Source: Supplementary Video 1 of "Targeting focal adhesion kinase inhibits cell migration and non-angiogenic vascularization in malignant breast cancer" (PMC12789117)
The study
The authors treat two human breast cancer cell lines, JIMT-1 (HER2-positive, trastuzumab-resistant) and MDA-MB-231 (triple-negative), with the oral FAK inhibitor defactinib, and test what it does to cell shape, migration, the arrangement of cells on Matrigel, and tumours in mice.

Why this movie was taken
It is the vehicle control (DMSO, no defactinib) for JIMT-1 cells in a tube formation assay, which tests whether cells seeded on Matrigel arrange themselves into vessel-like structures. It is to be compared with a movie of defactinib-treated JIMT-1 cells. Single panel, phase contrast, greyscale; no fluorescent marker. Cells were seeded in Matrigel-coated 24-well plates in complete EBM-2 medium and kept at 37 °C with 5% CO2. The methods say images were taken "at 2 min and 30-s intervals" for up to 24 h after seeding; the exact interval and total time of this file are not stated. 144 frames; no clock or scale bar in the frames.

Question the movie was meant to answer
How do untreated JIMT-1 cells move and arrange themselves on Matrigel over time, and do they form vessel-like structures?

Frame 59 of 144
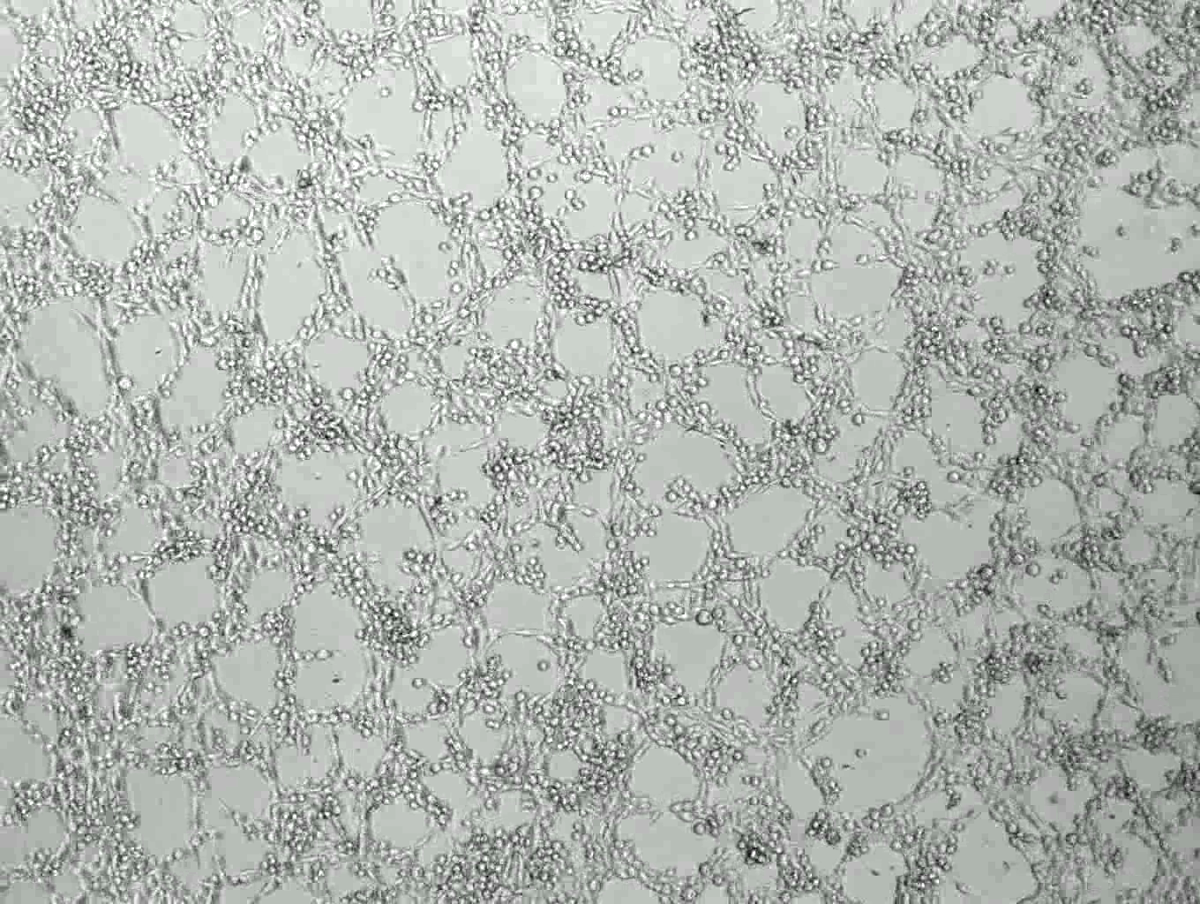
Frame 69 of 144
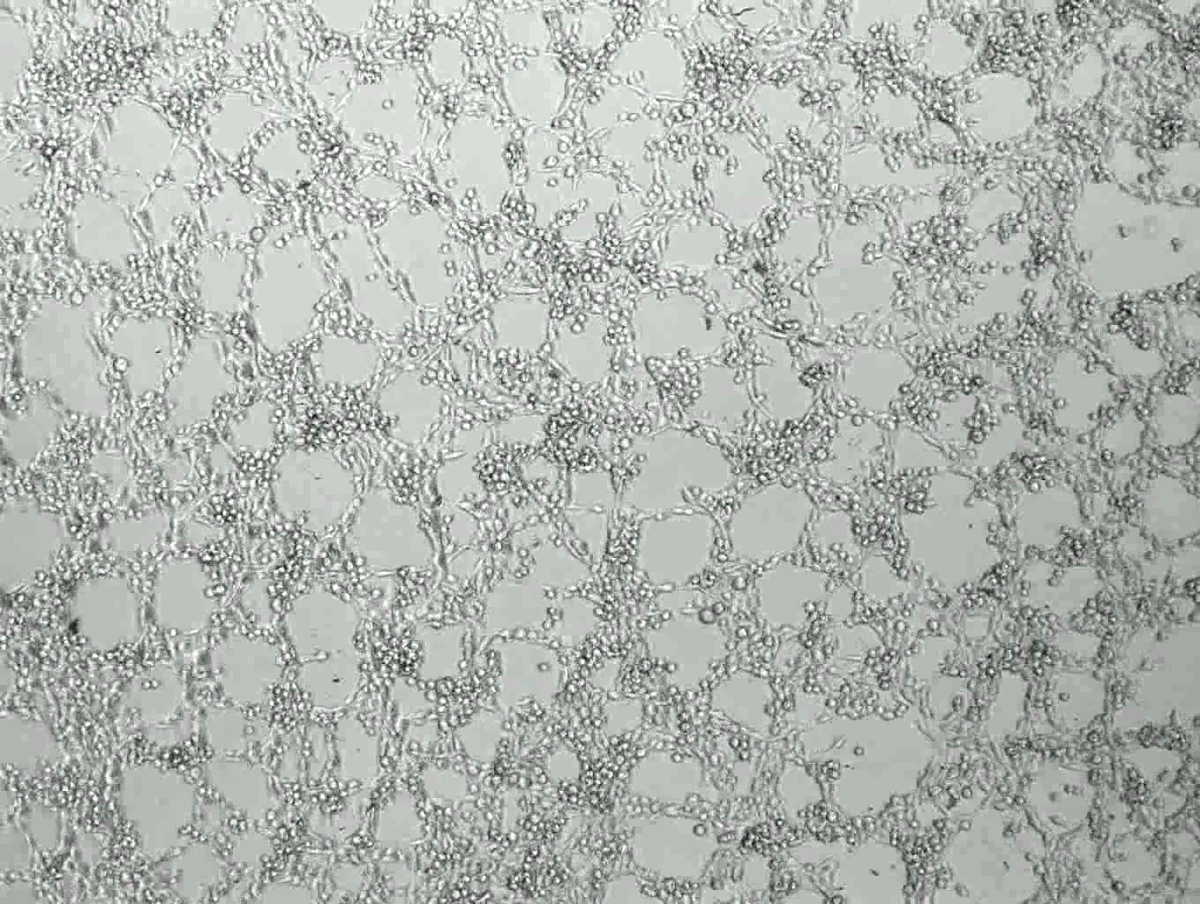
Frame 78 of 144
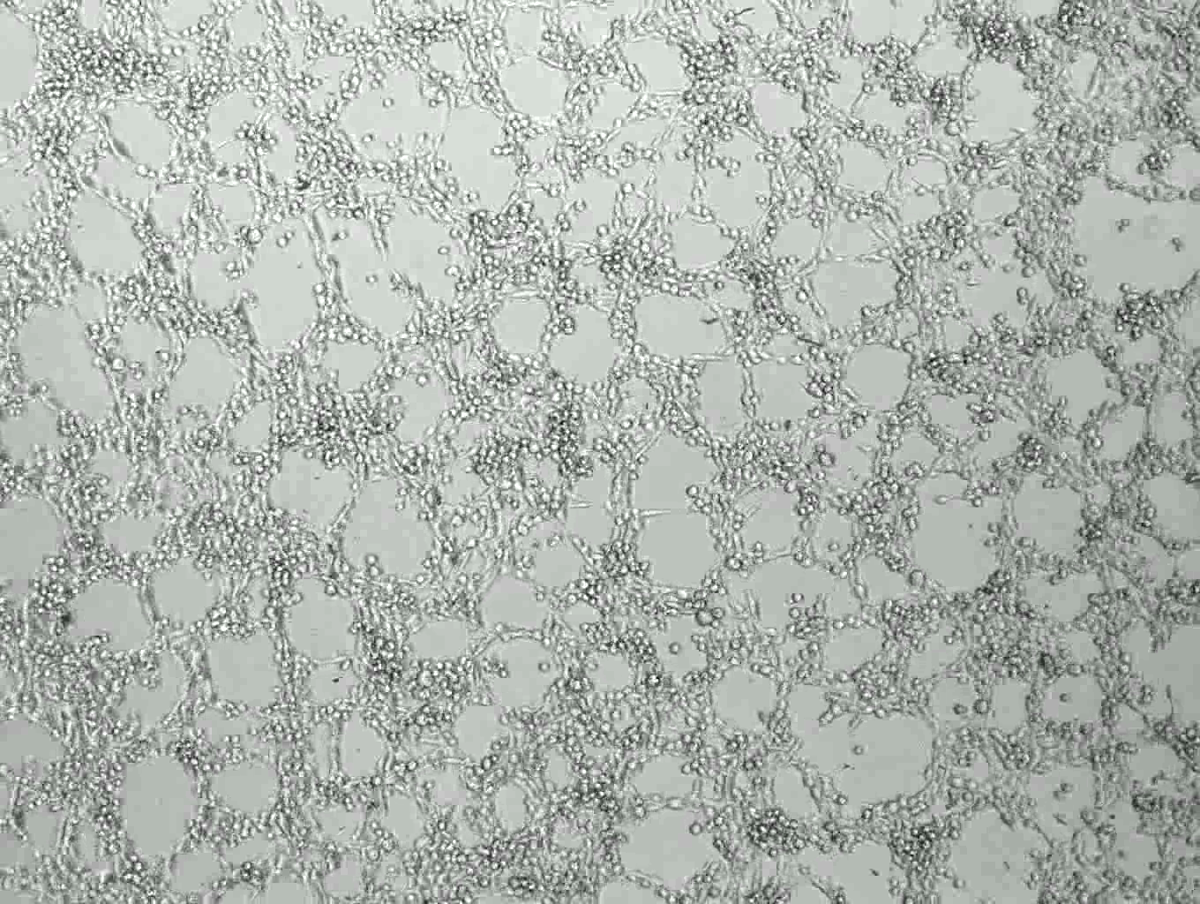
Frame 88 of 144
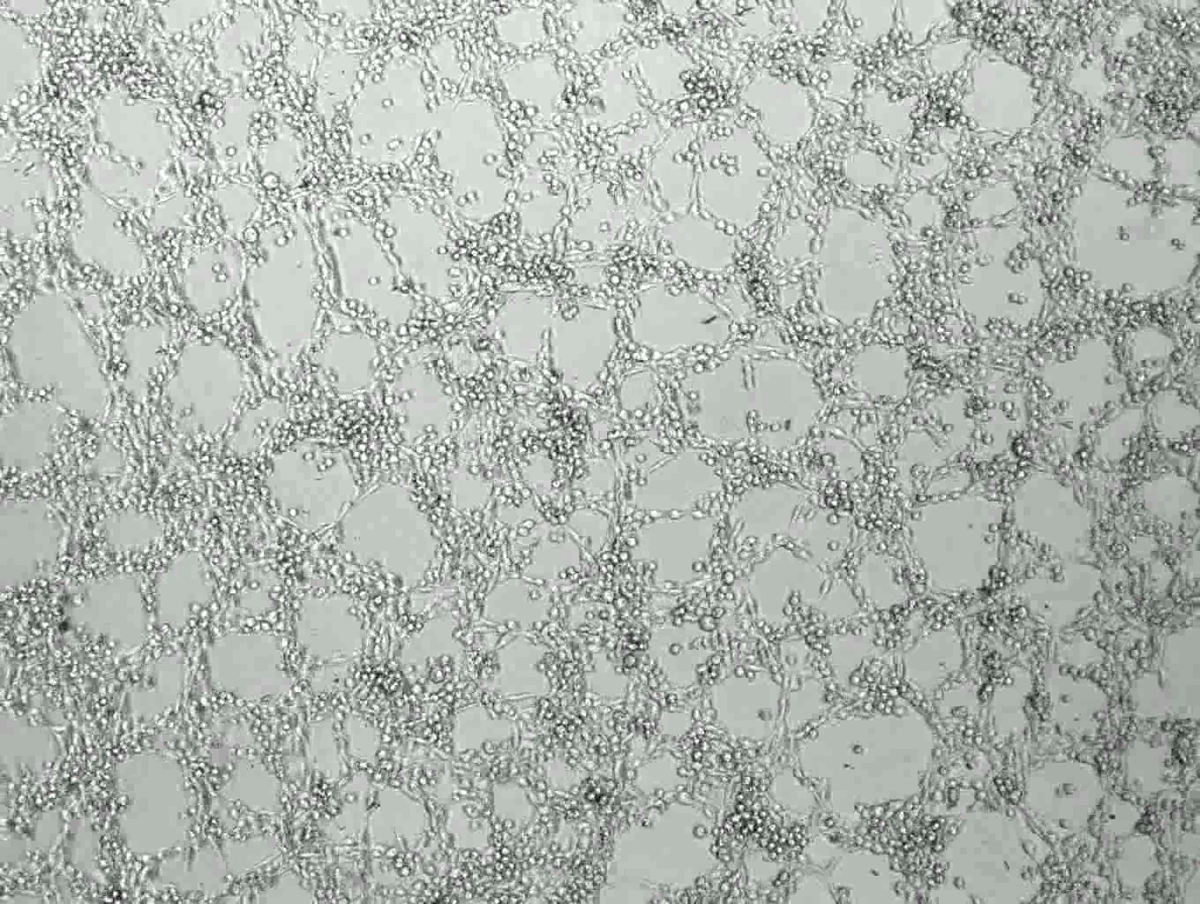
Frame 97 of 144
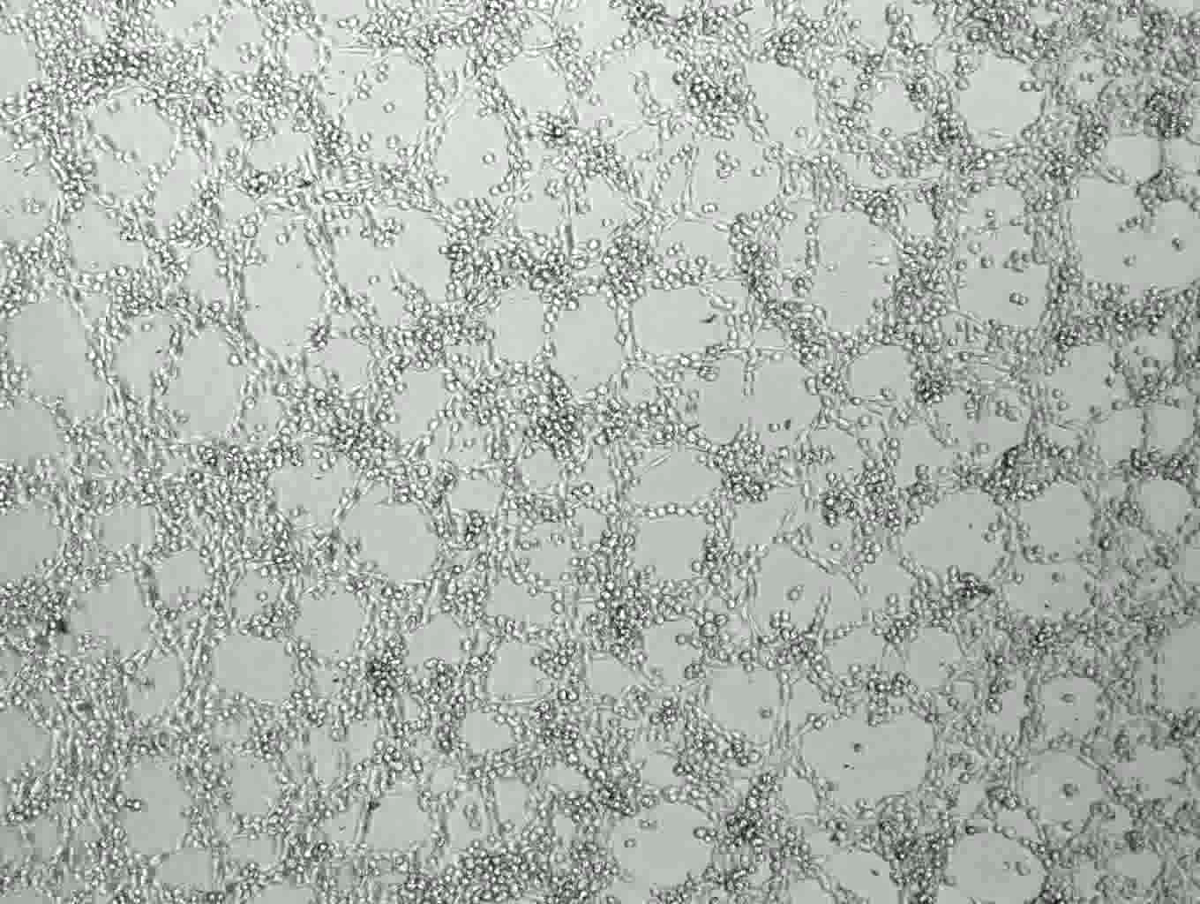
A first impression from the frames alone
The network stops opening and then partly fills in. Seen: bare spaces widen until about frame 50, plateau to about frame 95, then strands broaden and many small spaces close while the mesh stays recognisable (compare frames 62 and 99 with 123-144, in similar focus). The notes record bare area down by about a quarter. Known: A431 carcinoma cells on Matrigel are reported to keep enlarging their spaces through myosin II (PMC6834294). Inference: spreading, cell release from heaps, division or falling contractility outweighs traction late. A single endpoint count of tubes or meshes would miss this phase, and it affects comparison with the defactinib movie. The focus shift late in the movie makes the exact size of the fall uncertain.

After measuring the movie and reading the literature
Cell network stops opening, then partly fills in
In the one movie of untreated JIMT-1 breast cancer cells on a soft gel, bare spaces open until about half-way through, and then about a third of the bare area is slowly covered again; why is not known.

Untreated JIMT-1 cells begin as a crowded, even layer and rearrange on Matrigel into bands around bare spaces. The first reader said that this opening stops and partly reverses. It does, in the one control movie available, and by somewhat more than the quarter noted.

The cause is untested: the movie has no nuclear label, force or gel marker, and cells were not tracked.

What is seen: bare area peaks at 17.8% near frame 72 and ends at 11.6%, a fall of about one third. The described plateau is a slow rise to frame 73, a slow decline to about 97, then a faster fall. Twelve of 12 field tiles lose bare area. Spaces drop from 144 to 94 between frames 71 and 142. Small spaces come and go throughout, so their individual loss says little; spaces above 1000 pixels fall from 57 to 27, many by shrinking.

Image appearance changes around frames 98-118, but focus does not explain the fall: focus jumps hardly alter bare area, contrast is equal early and late, and blurring leaves a fall of 28-33%.

None of the 3 other movies reverses. Bare area keeps rising in MDA-MB-231 controls and in defactinib-treated JIMT-1 cells, which clump, and levels off in treated MDA-MB-231. This is thus not a general phase of such networks, and replication in JIMT-1 is unknown.

The likeliest reading, at about 45%, is that cell movement and number overtake contraction in a crowded field. A rough spot count rises about 13% to frame 115 while covered area rises 6%; but by frame 144 it is up only 3% with covered area up 9%, so a rise in cell number is not established. Heaps do not shrink, against release of their cells. A uniform 3-pixel inward shift explains total area but not the loss of 12 of 32 spaces of 1000-2000 pixels, so filling is partly patchy. Falling contractility, spreading and immigration remain open.

The paper's Fig. 1e includes 18 h and 24 h stills where the change can be seen but skips the probable peak, and no text found comments on it. The paper counts meshes, so the time chosen could alter a control count; treated cells barely form a mesh at any time, so the direction of the drug effect stands.

Transient Matrigel networks are known: MDA-MB-231 networks are reported to regress after 4 h and HUVEC tubes to disintegrate after 24 h. Filling in by JIMT-1 is a variation on that, in one well. Interest is modest.

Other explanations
1. Falling contractility or gel relaxation widens the bands (22%). For: reversal follows opening; PMC6834294 ties opening to myosin II; a 3 px shift fits total area. Against: 12 of 32 spaces of 1000-2000 px are lost where a uniform shift predicts none. No force or gel marker, so untested.
2. Individual cells flatten and spread (12%). For: late spot counts rise less than covered area. Against: up to frame 115 they rise more.
3. Cells leave heaps (8%). For: isolated cells seen in late spaces by eye. Against: heap area does not fall; isolated-object count drops 18 to 8 (weak test).
4. Immigration or late settling (8%). No tracking; not excluded.
5. Focus or segmentation artefact (under 5%). Against: blur test, focus-jump frames, equal contrast.

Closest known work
Nearest: PMC13362414 (opened): MDA-MB-231 networks on Matrigel persist up to 4 h and then regress, so the end point was set at 4 h. Same: a transient breast cancer network, so the time point matters. Differs: other cell line, earlier, mode of regression not described in the passages read; MDA-MB-231 in the present paper does not regress within its movie.
PMC9600603 (opened): HUVEC tubes on Matrigel disintegrate after 24 h. Differs: endothelial, disintegration.
PMC6834294 (opened): holes of A431, HT29, 3T3 and endothelial cells enlarge through contractility; at higher density cultures stay a monolayer. Differs: no refilling in passages read; Fig. 1E not viewed.
PMC6683360 (opened): same group, JIMT-1 forms tubes; end-of-assay counts.
PMC13256714 (opened): TNBC live imaging; no reversal in passages returned.
Left as new: that JIMT-1 bare area falls by about a third through filling rather than hole merging, in one field.

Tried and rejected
Focus artefact: rejected by blur test and focus-jump frames. Uniform edge advance: fits total area and small spaces, fails for 1000-2000 px spaces. Heap emptying: heap area not falling. Critical hole size as in PMC6834294: not needed for small-space loss, which geometry and ordinary turnover explain. Preferential loss of small spaces: weakened by turnover and by equal net loss above 1000 px. Rise in cell number: suggestive to frame 115, not sustained in late counts. Isolated-object count: too few. Checks returned nothing and were not used. Searches found no direct match for JIMT-1 kinetics or refilling. No tool calls remained for further tests.

